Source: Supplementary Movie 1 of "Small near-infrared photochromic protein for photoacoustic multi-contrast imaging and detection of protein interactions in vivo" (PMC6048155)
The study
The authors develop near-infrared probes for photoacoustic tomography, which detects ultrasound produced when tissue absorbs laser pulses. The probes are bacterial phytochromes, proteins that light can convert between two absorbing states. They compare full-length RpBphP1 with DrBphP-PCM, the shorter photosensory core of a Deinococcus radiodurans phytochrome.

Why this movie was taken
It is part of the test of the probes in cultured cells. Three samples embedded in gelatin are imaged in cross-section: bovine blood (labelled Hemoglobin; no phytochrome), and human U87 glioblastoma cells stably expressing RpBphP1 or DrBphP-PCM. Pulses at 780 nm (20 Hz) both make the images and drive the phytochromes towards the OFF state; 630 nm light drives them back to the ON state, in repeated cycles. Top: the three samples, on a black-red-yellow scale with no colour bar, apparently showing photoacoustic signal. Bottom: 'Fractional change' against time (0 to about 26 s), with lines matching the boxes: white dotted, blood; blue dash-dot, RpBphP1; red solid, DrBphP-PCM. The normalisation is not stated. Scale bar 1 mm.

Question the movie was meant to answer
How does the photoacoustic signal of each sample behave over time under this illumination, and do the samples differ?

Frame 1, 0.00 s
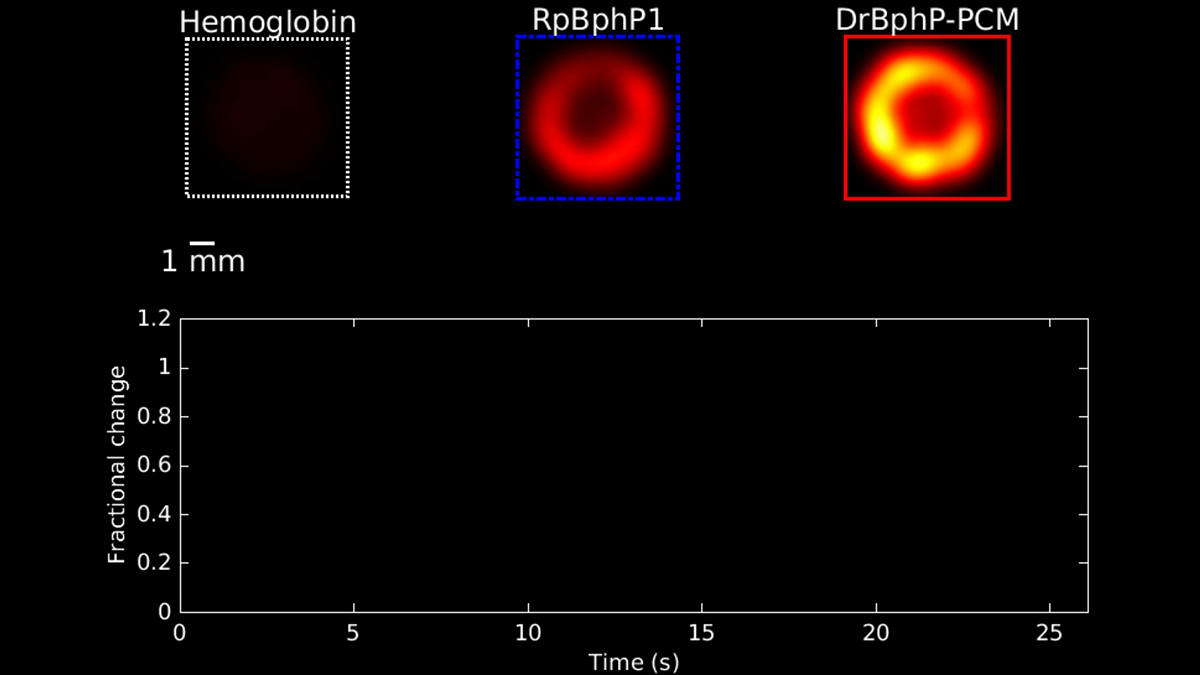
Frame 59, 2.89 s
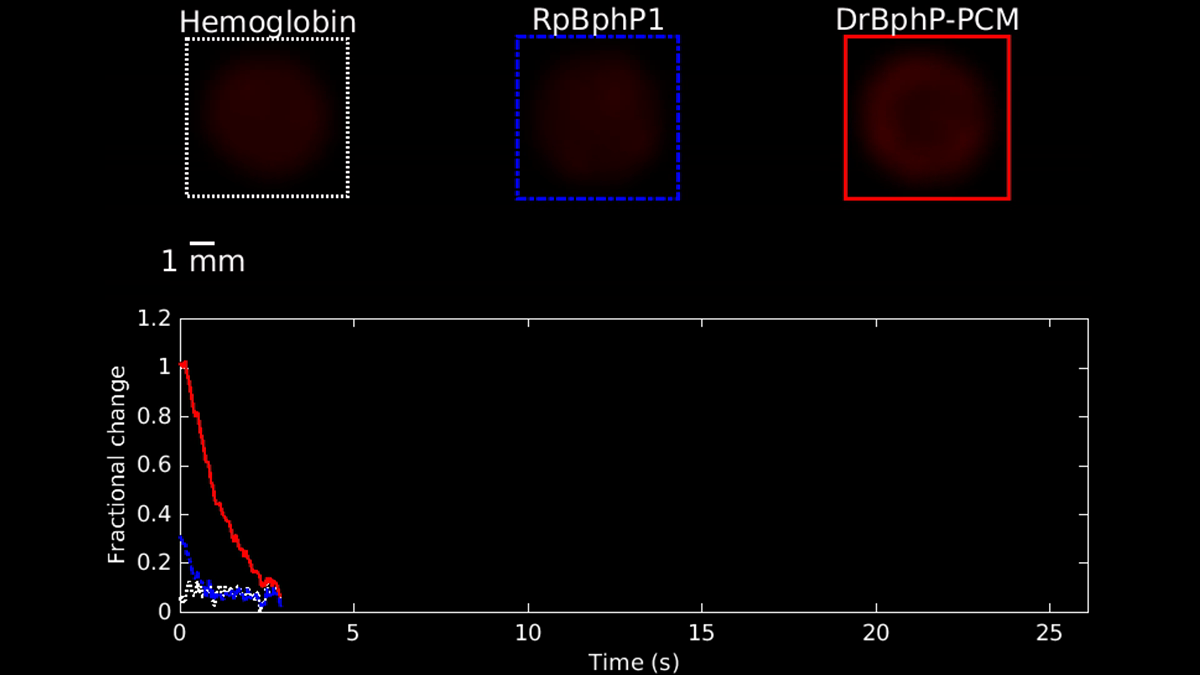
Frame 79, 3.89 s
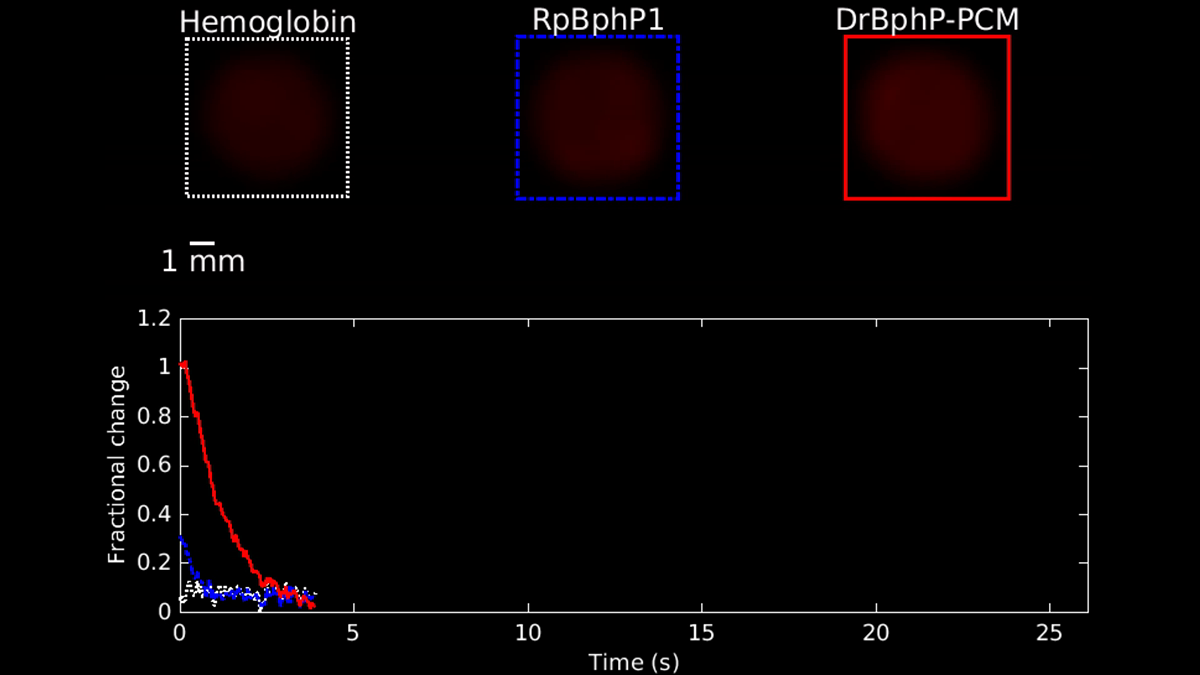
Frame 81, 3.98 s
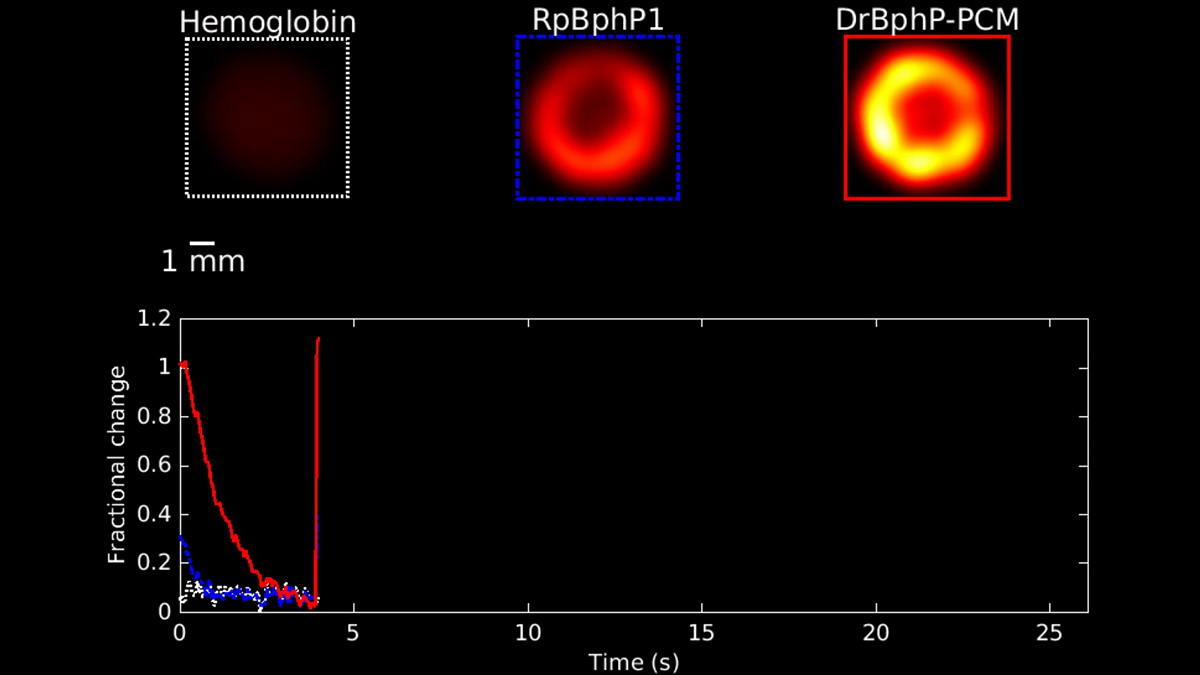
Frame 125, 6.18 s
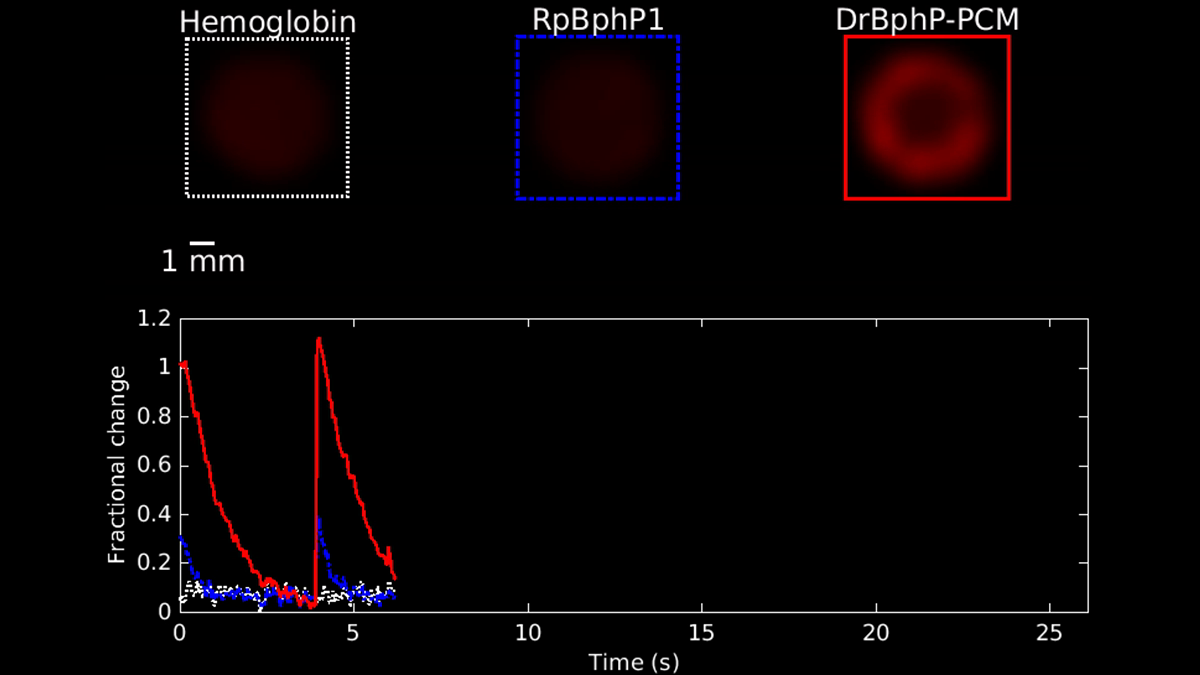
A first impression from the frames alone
Blood is almost dark at 780 nm and all three floors match, so the panels may show signal change rather than raw absorption. Seen: blood stays a faint, even disc near 0.1. Both cell samples fall to nearly the same faint, even disc when OFF. No trace is seen clearly below zero, and DrBphP-PCM repeatedly dips to about 0.02-0.04 late in its declines. Established: undiluted blood absorbs appreciably near 780 nm, and in earlier phytochrome photoacoustics blood often outshone the probe until an OFF image was subtracted. Inference: either the blood was strongly diluted, or the images and traces show modulation relative to an OFF reference, perhaps rectified and masked to circular regions. In the second case the common floor would be mainly noise. It would not report residual Pr or hemoglobin, and 'little signal comes from Pr' could not be concluded. A matched disc shape in three different samples fits a masked noise floor, but does not prove it.

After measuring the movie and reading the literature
Dark blood reflects signal change, not weak absorption
Blood looks almost black in this movie because the panels show how much the signal changes rather than how much light each sample absorbs; the paper's own unsubtracted pictures show blood as the brightest sample, so the movie's dark floor cannot be read as the absorption of blood or of the switched-off probes.

Pure blood should not look nearly black at 780 nm, yet in this movie it does. The first reader suspected that the panels show change rather than absorption. That part is right, and the supplement shows it. The further idea that the floor is mainly noise is only partly supported: no raw data, gelatin region or non-expressing cells are available, and a pure rectified-noise model did not fit best.

The observation holds. Blood averages 0.083; the cell samples settle at 0.072 and 0.062 when OFF. In the images all three become similar faint discs on an exactly black surround.

The floor does not look like leftover probe. When ON, both cell samples are rings about twice as bright at the rim as in the centre. At the floor that ring is gone in 12 of 12 cases, two samples at six switches each. A minor contribution is not excluded: the DrBphP-PCM floor correlates 0.415 with its ON pattern, though with a slope of only 0.006.

Timing shows how the images were processed. In 12 of 12 cases the cell floor rises about 1.5-1.75-fold in the single frame before the switch, while blood stays within 0.95-1.13, and no such rise appears at 132 non-switch times per tested sample. Faint discs halve at the file's end while bright ones barely fall at its start. A zero-padded five-frame median over strongly fluctuating pixels explains this. The best fits put the pixel mean at only 1.2-1.6 times the fluctuation, so noise is large, but a steady part of similar size remains. Rectified and unrectified versions fit equally well. The floor pattern is also reproducible, so drift, offset or reconstruction residue contributes.

The source settles the main point. Blood was pure. Supplementary Fig. 5c shows blood as the brightest sample in ON and OFF images and dark only after lock-in reconstruction; OFF cells remain visible. Supplementary Fig. 5d plots the movie's own run as 'fractional change'. There the floors do not match: about 0.06, 0.15 and 0.10 by eye. Equal floors in the movie therefore depend on offset handling rather than on the samples.

Movies 2 and 4 likewise lay fading probe colour over static anatomy. The nearest opened work outside the source, PMC9120076, removes blood in the same way.

So floor height here measures neither hemoglobin nor Pr, and 'little signal comes from Pr' cannot be concluded from it. Decay-rate comparisons, which rest on change, are not undermined. The finding is correct at its core, ordinary, and already visible in the supplement; what remains new is technical.

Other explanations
1. Blood diluted and panels raw. For: would make blood dim. Against: 'pure bovine blood' and bright raw blood in Supp. Fig. 5c. 0.01.

2. Floor is mainly residual Pr absorption. For: purified proteins keep about 0.12 of ON (Fig. 1f, by eye); DrBphP-PCM floor correlates 0.415 with its ON pattern; a steady component is needed. Against: ring absent 12 of 12, slopes 0.002-0.006, same level in blood, which has no Pr. As main source 0.07; minor part not excluded.

3. Display scaling alone. Against: no monotone scale makes the brightest raw sample the dimmest. 0.01.

4. Linear temporal smoothing instead of a median. Against: bright DrBphP-PCM is 0.93, not about 0.5, at frame 1 and the switch stays a one-frame jump. 0.05.

5. Slow drift or reconstruction residue. For: reproducible floor pattern (0.96-1.0) and blood pattern lasting seconds (0.53 at 15 frames). As main source 0.25, as contributor 0.6.

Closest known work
Nearest: PMC6048155 (source, opened). Same: raw blood bright, LIR blood dark, fractional-change traces of the same run. Left over: only the movie-processing details (filter signature, offset mismatch), which are technical.

PMC9120076 (opened): ON and OFF mouse images dominated by blood; their difference removes it. Same principle, different sample and processing.

PMC9932525 (opened): thermochromic probes, differential imaging removes steady blood signal.

PMC9272945 (search entry only): rectified noise floor in magnitude MRI; an analogy, not evidence.

The original 2016 BphP1 photoacoustic paper was not available under the id tried.

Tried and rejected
Floor as pure rectified zero-mean noise: my first reading, weakened by the model fit (chi2 19.5 against 1.7 with a mean) and by the reproducible floor pattern. Correlated noise could also lower the ratios, so it is not fully excluded.
Rectified against unrectified: cannot be separated (1.7 against 1.4).
Linear smoothing: rejected by frame 1 of DrBphP-PCM.
Residual Pr as main floor: not favoured, ring absent 12 of 12.
Blood end drop as a clean match: only partly; frames 521-523 read 1.17, 0.91, 0.54, so the penultimate frame is higher than the rectified model's 0.78.
Gelatin comparison: background is blacked out.
First intensity script failed on memory and was rerun.

